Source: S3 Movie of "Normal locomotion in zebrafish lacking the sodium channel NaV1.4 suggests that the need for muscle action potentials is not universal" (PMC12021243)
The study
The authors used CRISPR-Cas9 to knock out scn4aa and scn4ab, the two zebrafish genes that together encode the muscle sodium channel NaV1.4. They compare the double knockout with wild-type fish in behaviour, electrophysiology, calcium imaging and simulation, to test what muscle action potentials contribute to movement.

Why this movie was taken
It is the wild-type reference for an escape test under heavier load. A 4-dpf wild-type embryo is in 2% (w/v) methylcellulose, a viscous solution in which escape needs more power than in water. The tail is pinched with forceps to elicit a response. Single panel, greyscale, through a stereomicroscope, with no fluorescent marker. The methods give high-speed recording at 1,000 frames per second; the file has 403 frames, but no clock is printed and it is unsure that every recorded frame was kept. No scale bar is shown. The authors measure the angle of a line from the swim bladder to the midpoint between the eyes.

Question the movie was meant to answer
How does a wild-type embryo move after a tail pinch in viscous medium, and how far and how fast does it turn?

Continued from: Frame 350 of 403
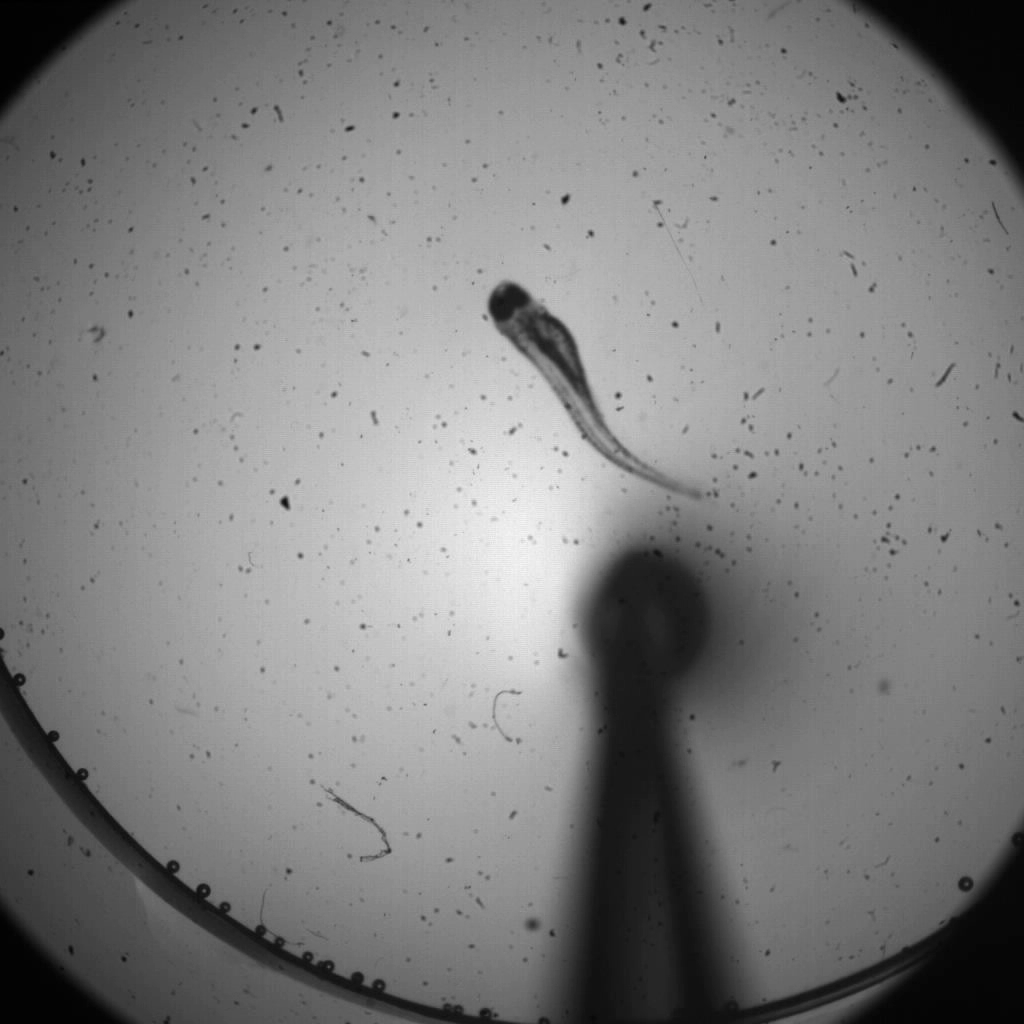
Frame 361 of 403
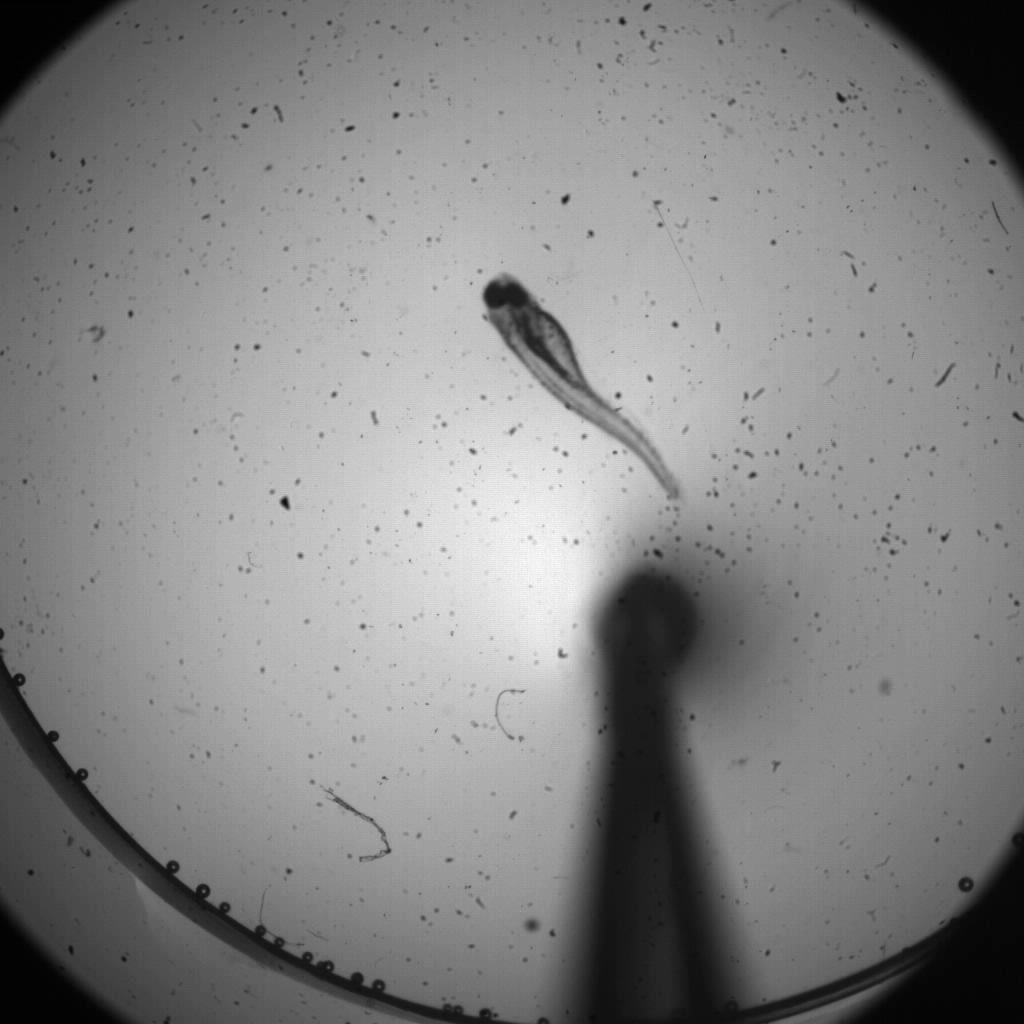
The fish takes another shallow stroke, with contraction probably passing from one flank to the other. The front-trunk bend tightens through frame 354, moves through mid-body by 355–357 and reaches the tail by 359–361, erasing the old tail-tip hook. By then the front trunk curves the opposite way, so the S at 361 roughly mirrors the one at 350. Front myotomes have probably relaxed while the rear ones still bend, though drag adds to the tail's lag.

The head reaches its limit at 354 and has swung back by about 361, so a half cycle still takes about 8–9 ms and the rhythm is unchanged. That swing is only about 20°, down from about 28°, which supports weaker motor drive rather than a new turn.

The eyes overlap until about 357 and separate by 361, so the fish is still rolling and some bending may be hidden. The head recoils and then advances, netting only about 2–3% of body length.

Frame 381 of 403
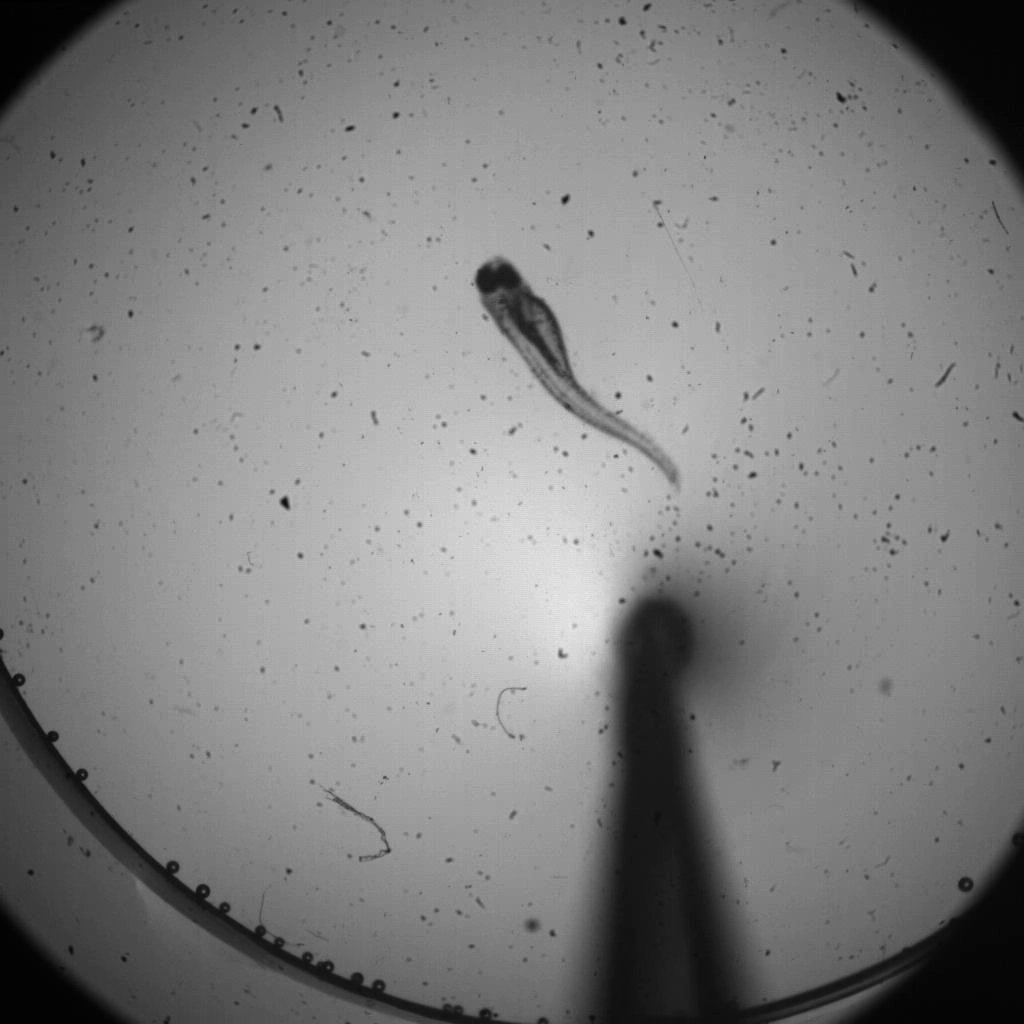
The fish completes one more full swimming cycle with little change in rhythm or strength, so its spinal circuit is probably still alternating the flanks. Having pulled free of the forceps near frame 145, it appears to sustain this without a new pinch. The front trunk bends the opposite way by 368. That bend moves through mid-body at 371 and reaches the tail by 374–378 as the old tail hook fades, so by 381 the posture nearly repeats that of 361–364. The cycle is therefore about 18 ms (roughly 55 Hz).

The head yaws only about 20–25° each way, recoiling until 371 and then advancing, for a net gain of about 5–6% of body length. The eyes overlap at 368–374 and separate again by 378, so roll still accompanies the stroke and may hide some yaw. Wild-type muscle still activates and relaxes quickly under viscous load, although movement cannot show how much of this depends on NaV1.4.

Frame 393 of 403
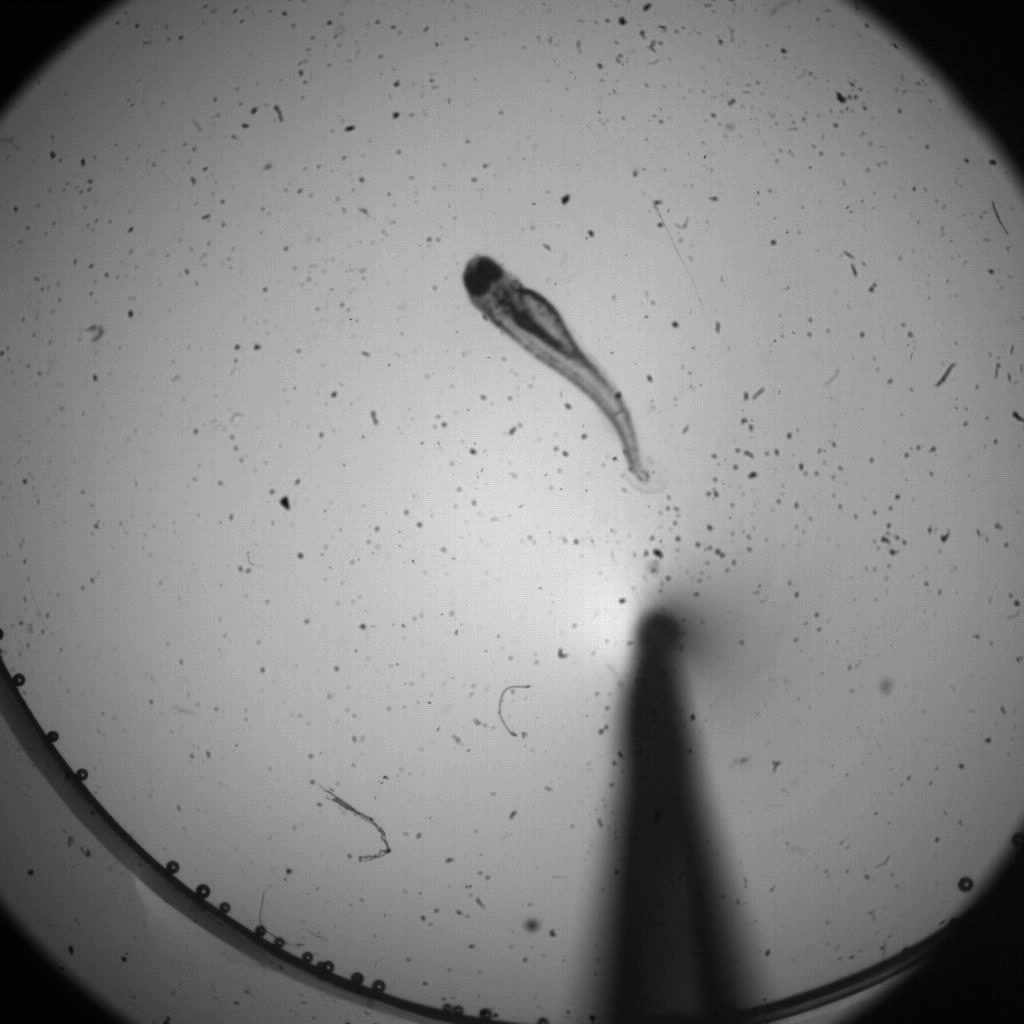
The fish adds about another half cycle of swimming, as contraction probably passes from one flank to the other. The mid-body bend of frame 381 moves into the rear body and erases the old tail-tip hook by 385. It then retreats to the tail end, leaving only a small hook at 393. The opposite bend appears in the trunk by 387–389 and spreads tailward. The posture at 391–393 roughly mirrors 381–383, so a half cycle takes about 10 frames, close to the earlier rhythm. Repeated brief NaV1.4 spikes would allow this handover, while viscous drag adds to the tail's lag.

The head yaws only about 20°, recoiling slightly until 389 and then advancing, so it shifts mostly sideways. The two eyes merge into one outline by about 385, while the yolk bulges on the same side through both bends. The fish therefore stays partly rolled, so these curves may include some dorsoventral flexion and are not a pure measure of flank contraction.

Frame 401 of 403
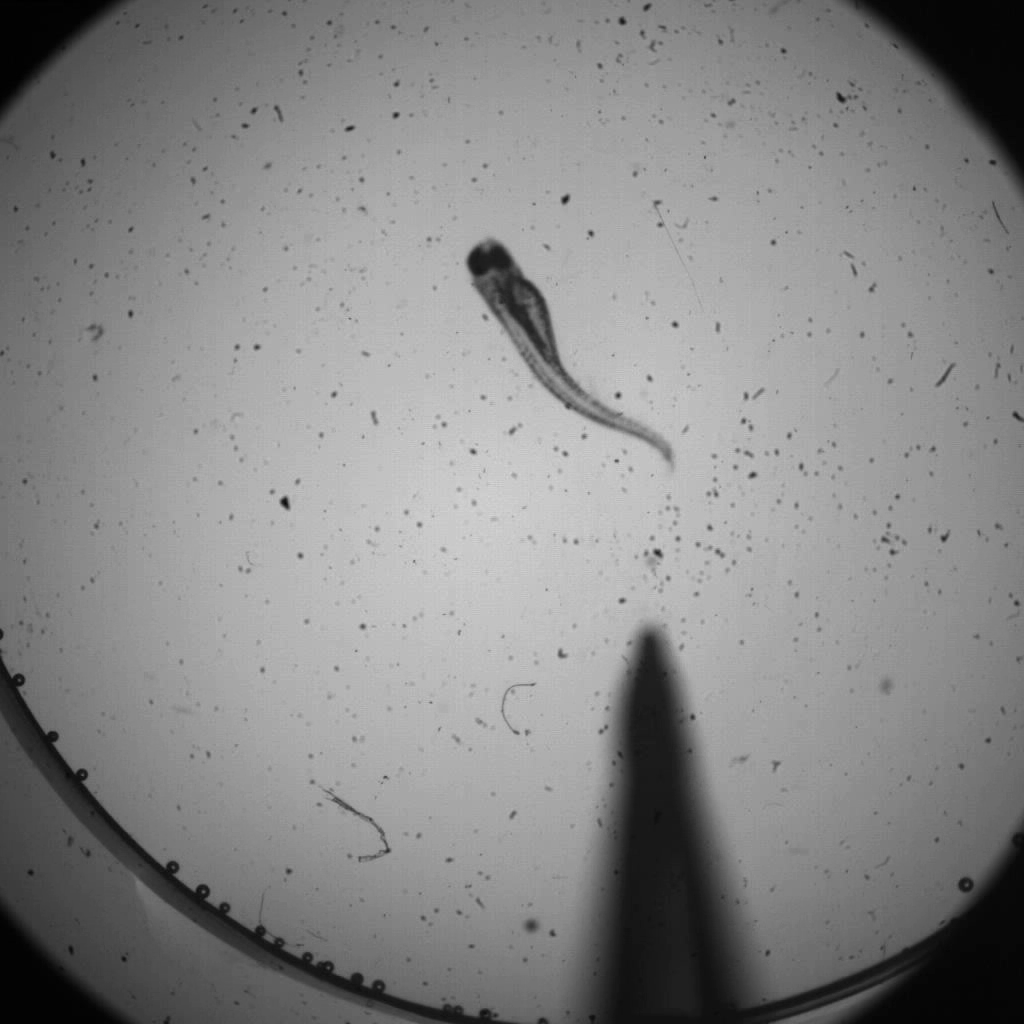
The fish is still swimming near the end of the recording, with contraction probably passing to the opposite flank for another half cycle. The rear-body bend of frame 393 retreats to the tail tip, erasing the old small hook by about 396 and leaving a new one by 401. Meanwhile an opposite bend deepens through mid-body, giving an S shape. This resembles the posture described at 381, and the head reached the same side at 380 and 399, so the cycle is about 19 ms (roughly 53 Hz), close to the earlier rhythm.

The head yaws about 15–20° and moves forward by roughly 5% of body length, partly through yaw and levelling, because the eyes separate by 397.

Across the movie, wild-type muscle has produced a turn of about 115–120°, peaking near 12–13° per ms, then repeated shallower strokes under viscous load. How much of this NaV1.4 spikes contribute can be judged only by comparison with the knockout.

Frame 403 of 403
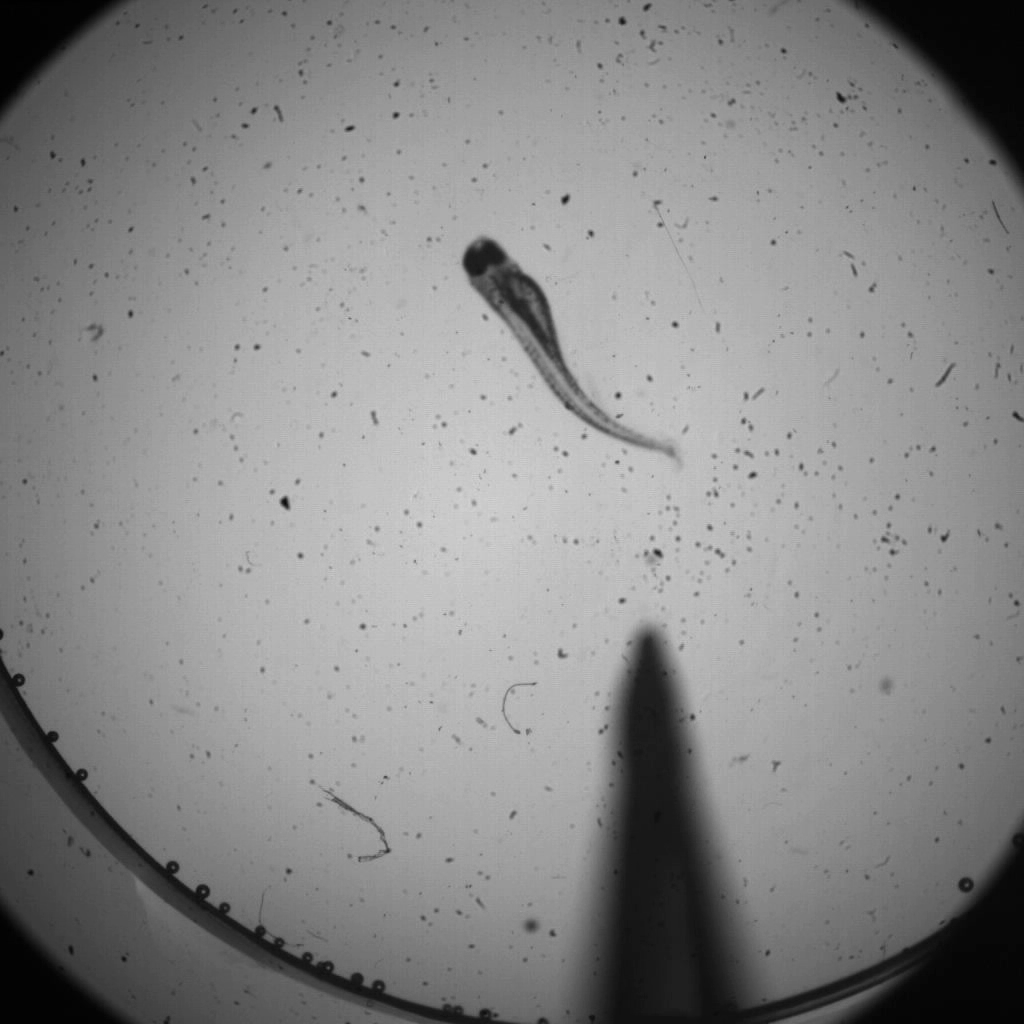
The recording ends in mid-stroke, with the wild-type fish still swimming. Over these last two frames the trunk bend slides a little further toward the tail and the front trunk straightens, so the front myotomes are probably relaxing while those further back are still shortened. The tail sweeps outward and the old opposite hook shrinks to the very tip. The lag there could be passive, because methylcellulose drag bends the thin tail fin as it sweeps.

The head turns only a few degrees and barely advances, which fits the shallow late rhythm and adds no new turn. The yolk still bulges on one side, so the fish remains partly rolled and this angle is approximate.

Because the fish has not stopped, the movie gives no end point for the response and only a lower limit, about 380 ms from its onset, on how long wild-type muscle can keep working in this viscous medium. Movement alone cannot show whether NaV1.4 spikes are needed for that endurance.

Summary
In zebrafish generally, tail touch excites sensory neurons that recruit hindbrain and spinal circuits. These fire motor neurons on one flank while inhibiting the other, and acetylcholine depolarises the muscle. NaV1.4 spikes are usually thought to trigger the calcium release that shortens the fibres, although in another study adult zebrafish lacking both genes escaped normally (PMC12604801). This movie shows only the resulting movement.

The lamp's steady 120 Hz flicker fits 1,000 frames per second with none dropped, so 1 frame is 1 ms. The forceps are shut by about frame 20 and the head starts to turn at 21–22. The fish alternates sides against the grip while its cycle lengthens from about 19 to 27–29 ms, then makes a deep, rolled bend peaking near 143. The closed tips never open, so thrust probably freed the tail, which is clear by 145–146. After a phase of rolling and out-of-plane bending, the fastest turn runs from 244 to 261. Swimming at about 53–58 Hz follows, with body waves passing tailward, probably as sequential myotome contraction plus viscous drag, and continues to the end at 403. From 277 to 403 the head advances only about a quarter of a body length.

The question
Largely answered for this one fish. It turns within a few milliseconds of full forceps closure, undulates while held, breaks free, turns strongly and then swims. Its largest tilt, about 110° near frame 143, is confounded by grip and roll. The best free turn is about 115–120°, from 35° on one side of the starting axis to 82° on the other, peaking at 12–13° per ms near 252, when both eyes stay separate. About 60° of it is reversed by 273, and the final heading is only about 35–40° from the start. Swings while held peak near 10° per ms. In the matching knockout movie, one embryo also reached about 10° per ms and alternated sides while held, so fast reversal by itself is not evidence of NaV1.4 spikes. One fish of each kind cannot show NaV1.4's contribution.

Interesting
1. The held fish began with a cycle of about 19 ms, slowed to 27–29 ms, stopped alternating, and once free settled at 17–19 ms. The tail anchor, a switch to struggling, or wider bends could slow the rhythm. Mechanosensory feedback normally speeds escape swimming in larvae (PMC5499942), so altered feedback is possible. The held knockout embryo also slowed, from about 19 to nearly 40 ms, so the slowing does not need NaV1.4 loss. Confidence is high for the timing, low for the cause. Motor nerve recording in held, released and paralysed fish would separate feedback from central drive.

2. Each head swing fell gradually, from 50–57° (282–301) to about 35° (318) and 20–29° (after about 328), with almost no change in rhythm. Fewer fast fibres may be recruited, since stronger movements bring in more of them (PMC11697752), or muscle may have tired. Confidence is moderate, as roll could hide yaw. Paired motor neuron and muscle recordings would show whether drive or muscle force falls first.

3. The fish rolls in step with many strokes, even after release, and near 195 its image shortens to about 60% of body length. This could reflect uneven dorsal and ventral muscle activation, poor balance, or passive twisting. Larvae normally right themselves using gravity and swim-bladder buoyancy (PMC10006170), so the state of the swim bladder may matter. Confidence is high for the roll, low for its cause. Two-camera 3D tracking with muscle calcium imaging, and vestibular mutants, could test it.

